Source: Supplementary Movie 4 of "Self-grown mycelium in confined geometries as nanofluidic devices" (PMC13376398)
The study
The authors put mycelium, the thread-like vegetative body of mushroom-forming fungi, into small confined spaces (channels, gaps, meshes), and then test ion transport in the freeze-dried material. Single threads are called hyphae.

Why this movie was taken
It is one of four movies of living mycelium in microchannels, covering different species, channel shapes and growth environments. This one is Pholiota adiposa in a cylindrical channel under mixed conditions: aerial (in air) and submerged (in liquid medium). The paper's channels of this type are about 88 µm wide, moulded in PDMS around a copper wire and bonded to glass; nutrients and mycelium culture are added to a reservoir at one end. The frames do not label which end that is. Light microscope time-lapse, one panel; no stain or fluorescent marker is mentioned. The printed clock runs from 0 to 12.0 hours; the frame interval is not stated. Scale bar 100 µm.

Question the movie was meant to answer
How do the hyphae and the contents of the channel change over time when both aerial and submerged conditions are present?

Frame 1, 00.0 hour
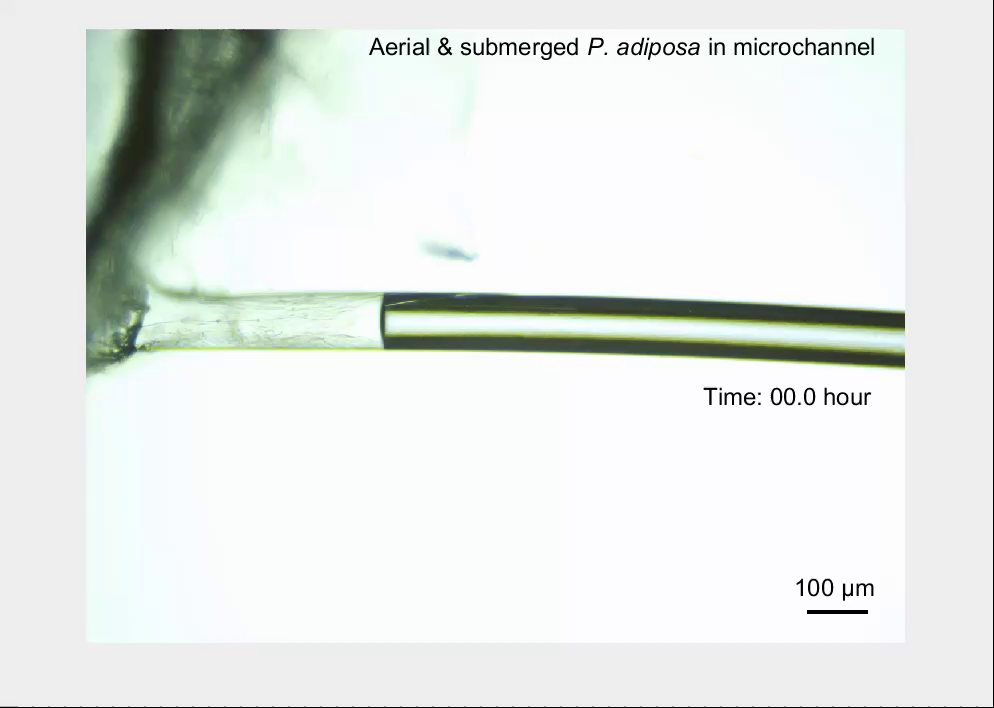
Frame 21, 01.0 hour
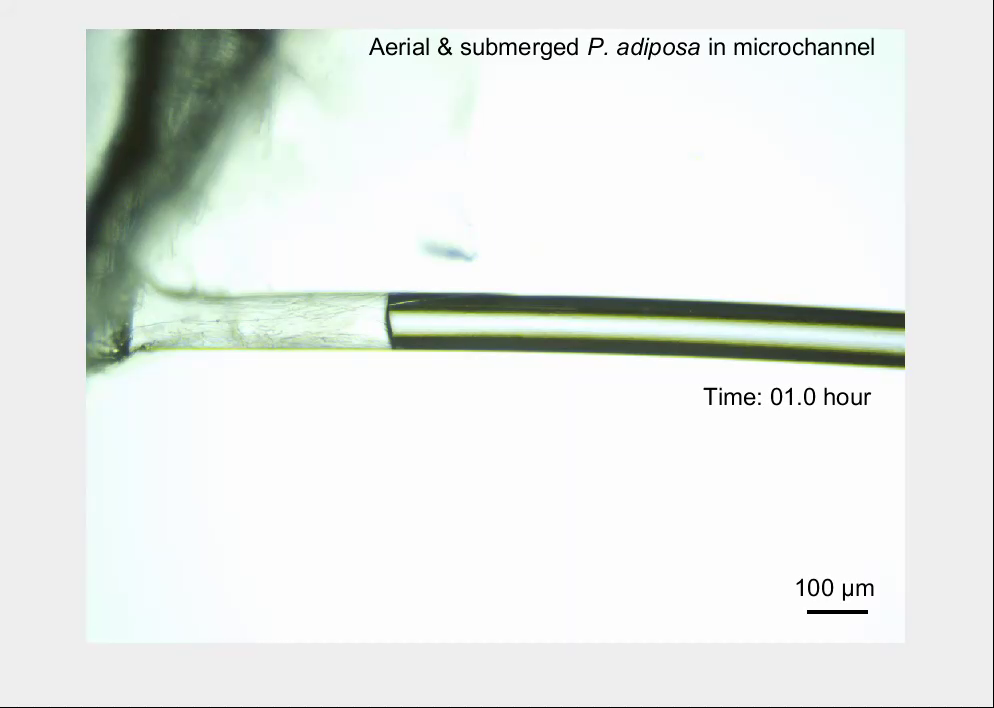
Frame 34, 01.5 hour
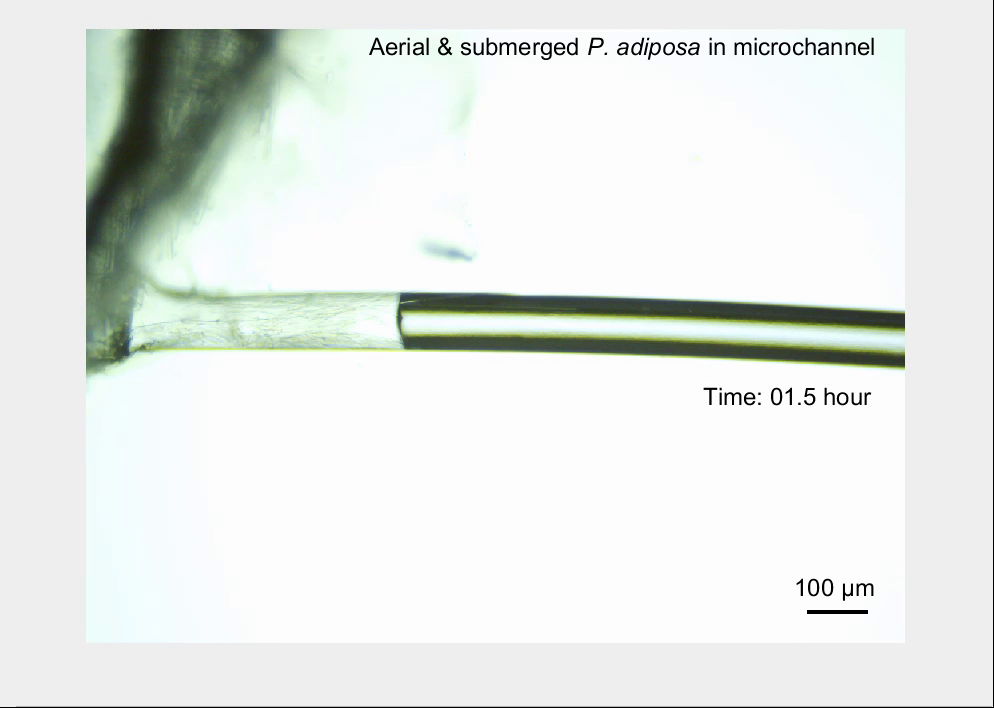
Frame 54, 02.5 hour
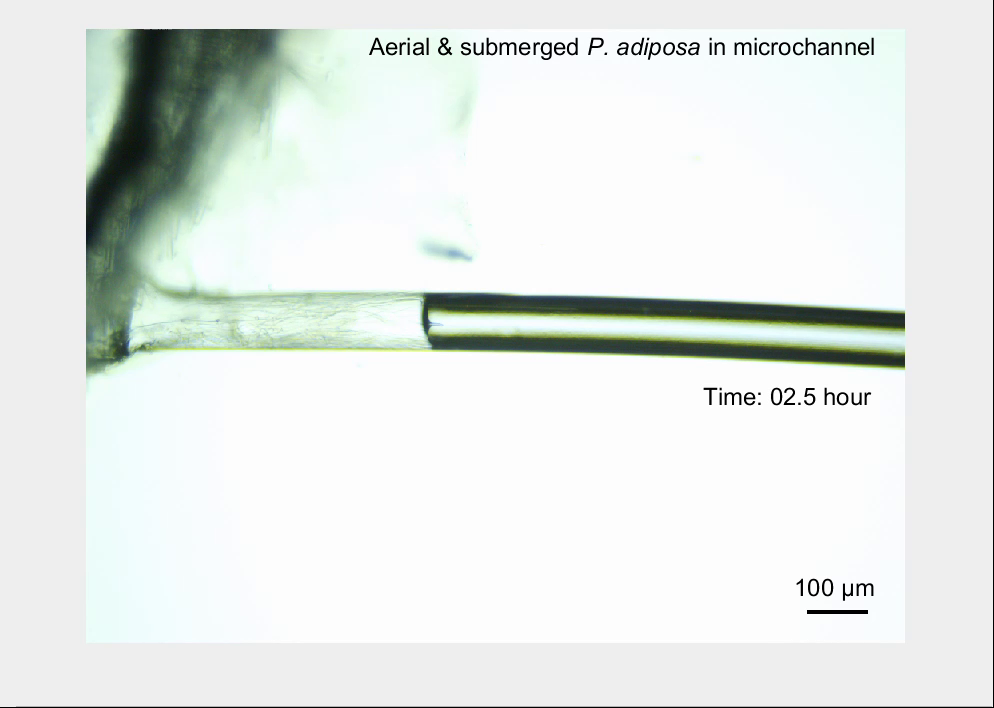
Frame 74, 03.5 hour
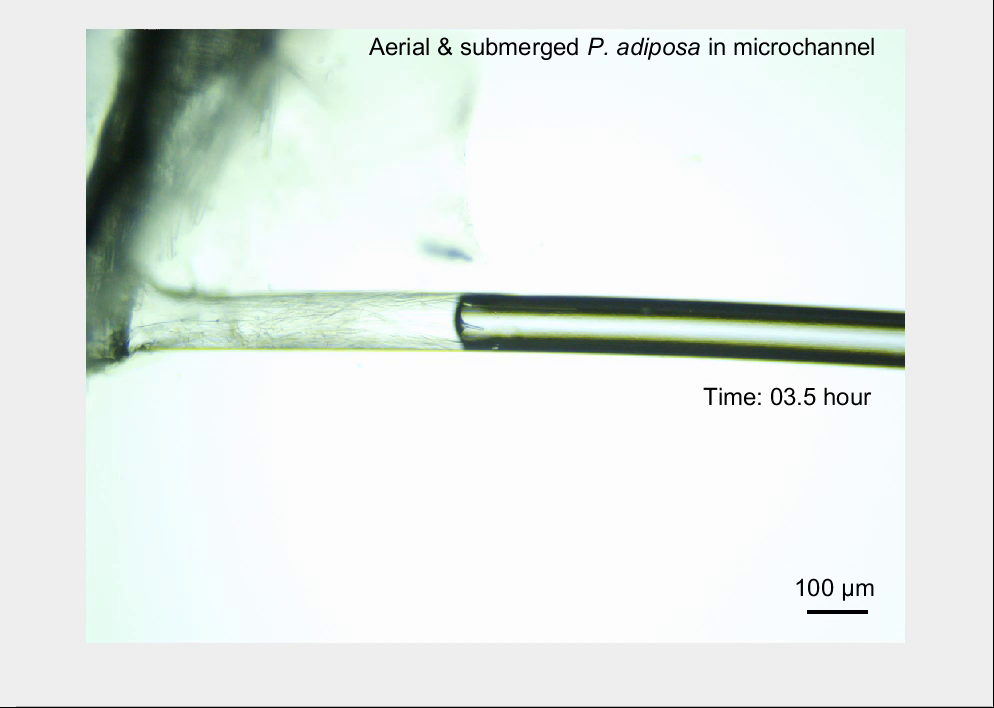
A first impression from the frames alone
The meniscus becomes much more cupped over 12 h, and is most cupped when the medium stalls. Seen: at 0 h the meniscus is a thin, shallow arc. By 3.5 h its edges lead at both walls. From about 9.5 h it is a thick dark crescent with long arms along the walls, and it keeps that shape at 11.5-12.0 h, when it advances only a few micrometres per half hour. Established: a liquid surface concave toward the air, with leading edges, means a wettable wall, while untreated PDMS repels water. Inference: the apparent contact angle falls over hours, as if fungal surface-active proteins, polysaccharides or medium components condition the wall. A strongly curved meniscus should pull harder, so the late stall is a paradox. The contact line could be pinned while liquid is drawn back by evaporation, hyphal uptake or reservoir suction, and this would deepen the curve without wetting having improved. The notes mention curvature only around 3.5 h and do not treat it as a 12 h trend. A focus change along the sloping channel could thicken the dark band.

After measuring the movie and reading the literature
Liquid edge becomes more cupped during fungal growth
In one film of one channel, the edge of the liquid changed over 12 hours from nearly flat to deeply cupped while fungal threads grew through it, but the cause is untested and finer checks did not tie the change to the threads.

First, what failed or could not be done. There is no sterile or killed-fungus channel, and no other movie has a comparable meniscus (0 of 3). Inside this movie, the tests linking hyphae to the shape of the liquid edge came out negative. Once the common time trend is removed, the amount of visible hyphae ahead does not predict a deeper cup, and the channel side with more hyphae does not advance more in the next step (10 of 20 steps). The lower edge leads in all 25 images, wherever the tips are. So the cause is open.

What is seen is the change in shape. In one channel growing Pholiota adiposa, with 25 independent images, the liquid edge goes from a shallow arc to a deep cup. The depth of its outline rises from 8 to 29 µm, and the dark band on its axis thickens from 8.4 to 29 µm; both give an apparent angle of about 70° at the start and 23° at the end. Drift, wall sharpness and channel width do not explain it. The path is uneven: each measure increases in only 16 of 24 steps, the outline relaxes at 5-6 h, the band thickens mainly after 6 h, and the two angles disagree by more than 15° in 6 images.

The cup is deepest in the late stall, but it was nearly flattest when the edge stood still at the start, and depth is uncorrelated with speed overall. The edge also became more cupped while still moving, so pinning alone is not enough.

The tips and the liquid travel at similar average rates, 80 and 78 µm/h from 3.5 to 11 h, with tips 59-85 µm ahead; the lead widens, and single steps match only weakly. In the last hour the liquid slows and the tips run on to at least 118-133 µm ahead.

I put about 40% on the fungus making the wall easier to wet, 30% on falling liquid pressure, and 18% on the medium or the plasma-treated wall without the fungus. The reader's premise of plain water-repellent PDMS does not hold. Because flow is so slow, a deep stationary cup only requires suction and a wettable wall, so it is not a paradox (inference).

The paper neither discusses nor plots this. Fungal effects on pore wetting are already published with replication (PMC8292388). What remains is a single descriptive time course.

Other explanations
1) Liquid pressure falls (evaporation, uptake, drying reservoir) and deepens the cup: main cause 30%, and it may act together with wetting. For: near-static curvature must match a pressure difference; the meniscus slows at the deepest cup. Against: the cup deepens during advance too (1-11 h, rho 0.81 and 0.90), which also needs a wall that allows the low angle. Untested. 
2) Medium or wall treatment without the fungus: 18%. For: the device was oxygen-plasma bonded, so the wall is not ordinary untreated PDMS; the first image is already concave at about 70°; the failed hyphal tests leave this open. Against: hydrophobic recovery (PMC8950181, abstract only) would go the other way. Untested. 
3) Focus, channel position or hyphae confusing the outline: 8% as the main cause, though they clearly add noise (two measures differ by more than 15° in 6 of 25 images). Against: stable wall sharpness, width and drift; both measures give the same start and end. Time and position cannot be separated. 
4) Compressed trapped air: 2%. The far end is drawn open to ambient air, although this particular device is not shown.

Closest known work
Nearest: PMC8292388 (opened). In air-filled soil chips 80% of pores with hyphae filled with liquid against 40% without, and exudates are suggested to raise wettability. Same: fungus and wetting in a PDMS-glass chip, with far better replication. Differs: no single meniscus shape followed in the passages read. 
PMC13637486 (opened): hyphal and liquid fronts both measured for Pythium ultimum in a hydrophobic PDMS channel; hydrophobins and biosurfactants discussed, mechanism 'remains unclear'. Differs: oomycete, days, liquid patches, no meniscus shape in the passages read. 
PMC5445765 (opened): review; class I hydrophobin coatings bring hydrophobic surfaces to 36-63°, SC3 lowers surface tension from 72 to 24 mJ/m2. A possible agent only; our final 23° is below that range. 
PMC7481688 (opened) says hyphae break air-water interfaces; PMC8163874 (opened) shows basidiomycetes in air-filled chips; no meniscus shape found in either. 
PMC6474331 and PMC8950181: abstracts only. 
Left as new: one half-hourly record of meniscus curvature beside a growing basidiomycete front, cause unknown.

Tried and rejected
Defocus, drift and channel taper as the main cause. Cupping as direct cause or effect of stalling (early standstill is flat; no overall correlation with speed). Hyphae ahead as predictor of cup depth (detrended rho -0.35 and -0.03). Hyphal side as predictor of which edge advances (10 of 20 steps). My earlier argument from tips clustered on the leading lower side is withdrawn: the lower edge leads in 25 of 25 images. The raw hyphae-cup correlations (0.57, 0.77) are a shared time trend. Second routine's values at 8.0, 8.5 and 10.5 h rejected as hyphal misfits. A non-moving streak at 0-1.5 h could be a scratch or arrested hypha. The tip detector uses the 0-1.5 h images as background, so it cannot see tips in those images; a small on-axis bump is visible by eye at 1.5 h and a tip at 2.0 h.

